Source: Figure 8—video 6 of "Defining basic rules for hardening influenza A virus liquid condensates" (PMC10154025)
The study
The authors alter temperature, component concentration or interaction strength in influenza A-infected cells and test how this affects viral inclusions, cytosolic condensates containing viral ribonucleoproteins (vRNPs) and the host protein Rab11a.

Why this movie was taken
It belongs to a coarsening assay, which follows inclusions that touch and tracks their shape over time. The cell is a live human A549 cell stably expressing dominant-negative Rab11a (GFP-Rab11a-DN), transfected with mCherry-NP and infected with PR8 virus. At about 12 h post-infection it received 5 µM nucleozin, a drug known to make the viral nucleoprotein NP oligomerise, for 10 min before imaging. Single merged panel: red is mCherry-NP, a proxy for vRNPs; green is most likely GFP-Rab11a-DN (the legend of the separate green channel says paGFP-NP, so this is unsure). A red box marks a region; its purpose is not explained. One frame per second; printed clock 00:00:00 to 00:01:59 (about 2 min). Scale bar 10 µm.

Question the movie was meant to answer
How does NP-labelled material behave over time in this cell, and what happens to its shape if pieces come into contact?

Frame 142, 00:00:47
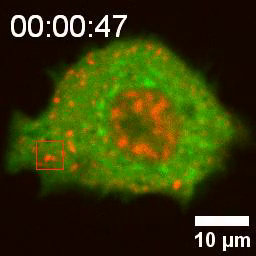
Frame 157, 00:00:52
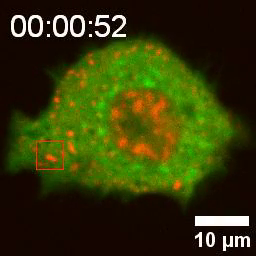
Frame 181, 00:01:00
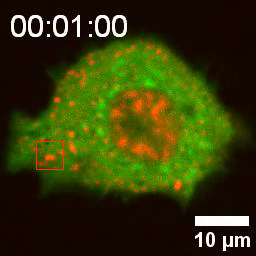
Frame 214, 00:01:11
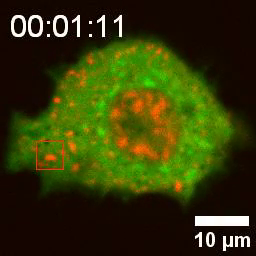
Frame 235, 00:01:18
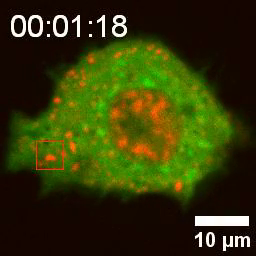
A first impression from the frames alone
Two NP pieces draw together over about 25 s, then stop as a two-lobed bar. Seen: the lobes close from about 1.4 to 0.9 µm between about 00:00:35 and 00:01:00. They then stay a flat, slightly arched bar about 1.6-1.8 times as long as wide to the end. Known: a low-viscosity droplet this size should round within seconds, and nucleozin bridges NP molecules. Inference: closing and relaxing come apart. Something brings the pieces together, but the joined body does not flow, as expected of adhesive, cross-linked NP. The bar narrows slightly early on and then plateaus, which looks more like a yield-stress or gel-like arrest than a slow liquid. Unresolved tethered neighbours remain possible.

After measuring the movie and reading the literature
Drug-treated virus clumps draw close, stay elongated
In one flu-infected cell given nucleozin, one pair of neighbouring viral-protein clumps moved closer over about half a minute and stayed elongated for the last minute, as the authors already describe for drug-hardened inclusions that stick without rounding up; whether the two clumps really touched could not be seen.

What could not be tested comes first: whether the two pieces touch, whether they exchange material, and whether the end state is a true stop. The evidence is one pair in one cell at one focal plane.

Influenza NP normally gathers in liquid inclusions that fuse and round up; nucleozin glues NP together. The reader saw two NP pieces close in and then stop as a bar, and proposed gel-like arrest.

The closing is real. The centre distance falls from 1.2-1.3 µm at 10-35 s to 0.88 µm at 60-75 s, or 1.39 to about 0.93 with free width. The body then stays about 1.6-1.75 times as long as wide. Some bar pixels reach the display ceiling, but leaving out the bright pixels changes neither result. Bleaching and whole-field focus change are excluded.

Several measurements go against the stronger reading. The right piece brightens 1.75-fold while the left does not, and the pair turns nearly 30 degrees and back, so part of the event may be movement into focus or arrival of another piece. No dip separates the lobes later, and one-body and two-body fits win in turn depending on the assumed width. Lone puncta can have ratios up to 1.5. A plateau and a four-minute decay fit equally, so gel-like arrest is not supported over slow flow.

The comparison movies agree on hardening, with small counts. One of one DMSO pair rounds, from 2.7 to 1.3 in 4 s and 1.16-1.29 at the end, though noisily (1.3-1.7) for about 10 s. One of one other nucleozin pair stays elongated, but it dips to 1.5 and re-opens to 2.5-2.9, so lasting closure did not repeat.

The paper already makes the main claim. This cell and box are Figure 8D; the text says such inclusions cannot fuse, Figure 6H draws the doublet, Figures 6I and 8E plot a flat ratio, and Figure 10 draws branched clumps. A later paper says nucleozin inclusions stick together but do not coalesce into a sphere. Simulations cover the general physics.

One discrepancy deserves a look: the printed 20-100 s panels resemble each other and the movie's first half minute, not its even bar at 60-100 s. This is a comparison by eye and the cause is unknown.

Verdict: closing and persistent elongation are seen; sticking by crosslinked NP is inferred and already reported; contact and gel versus slow fluid are undecided.

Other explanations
(1) Two bodies side by side, not joined (about 35%; overlaps the best reading). For: two sources with free width fit better; 1 of 1 other nucleozin pair compacted and then re-extended. Against: this bar swings 28 degrees and back while staying together; one ellipse fits better at fixed width.
(2) Focus shift of the right piece, or arrival of a third piece, makes part of the apparent closing (about 40%, compatible with others). For: right lobe x1.75, left x1.00, swing at the same time. Against as sole cause: the geometry then holds for 60 s. Untested, since there is one focal plane.
(3) Very slow viscous rounding, tau about 4 min (about 15%). For: AR trend from 60 s, equal BIC; the trend is the same with clipped pixels removed. Against: trend from 70 s and the spacing slope both include 0.
(4) Display clipping: rejected for closing and AR. Whole-field focus, bleaching, repeated frames: rejected (nuclear red 33-34 throughout; 41-puncta median 1.06; triplicates collapsed).

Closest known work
Nearest opened: PMC10607852 (cites the source as its own earlier work): with nucleozin, inclusions 'are able to stick together but not to coalesce into a sphere'. Same: finding and drug. Differs: PA-mNeonGreen virus, 2 h drug, no dominant-negative Rab11a.
PMC10154025 (source, opened): same pair and same conclusion; shows it as unchanged at AR about 2.
PMC8924231 (opened; simulations): strong binding arrests droplet fusion in aspherical shapes. Same physics, no virus.
PMC8811844 (FUS arrested coalescence), PMC11788481 (sticker-spacer arrest), PMC10531356 (RSV hardening): abstracts only.
Left as new: only the time course of this one pair (closing over about 25-30 s, AR about 2.4 to 1.6) without active Rab11a.

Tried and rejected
Moment and half-maximum AR were too noisy before 35 s. The first Fig 6 fit included the white box and was meaningless; redone with it masked; values before contact there remain unusable. Several lone-puncta fits diverged, so spot width is approximate. Clipping tested and rejected as the cause. Other close pairs in this cell: 11, 14 and 15 neighbour pairs 0.7-1.7 µm apart in three windows, but these were not tracked as contact events (overlapping neighbours, box edges included), so they give no second case. Green at the bar is 0.93-0.97 of surroundings with negative correlation to red: no sign of enrichment. Mass balance unusable because the right lobe brightens.

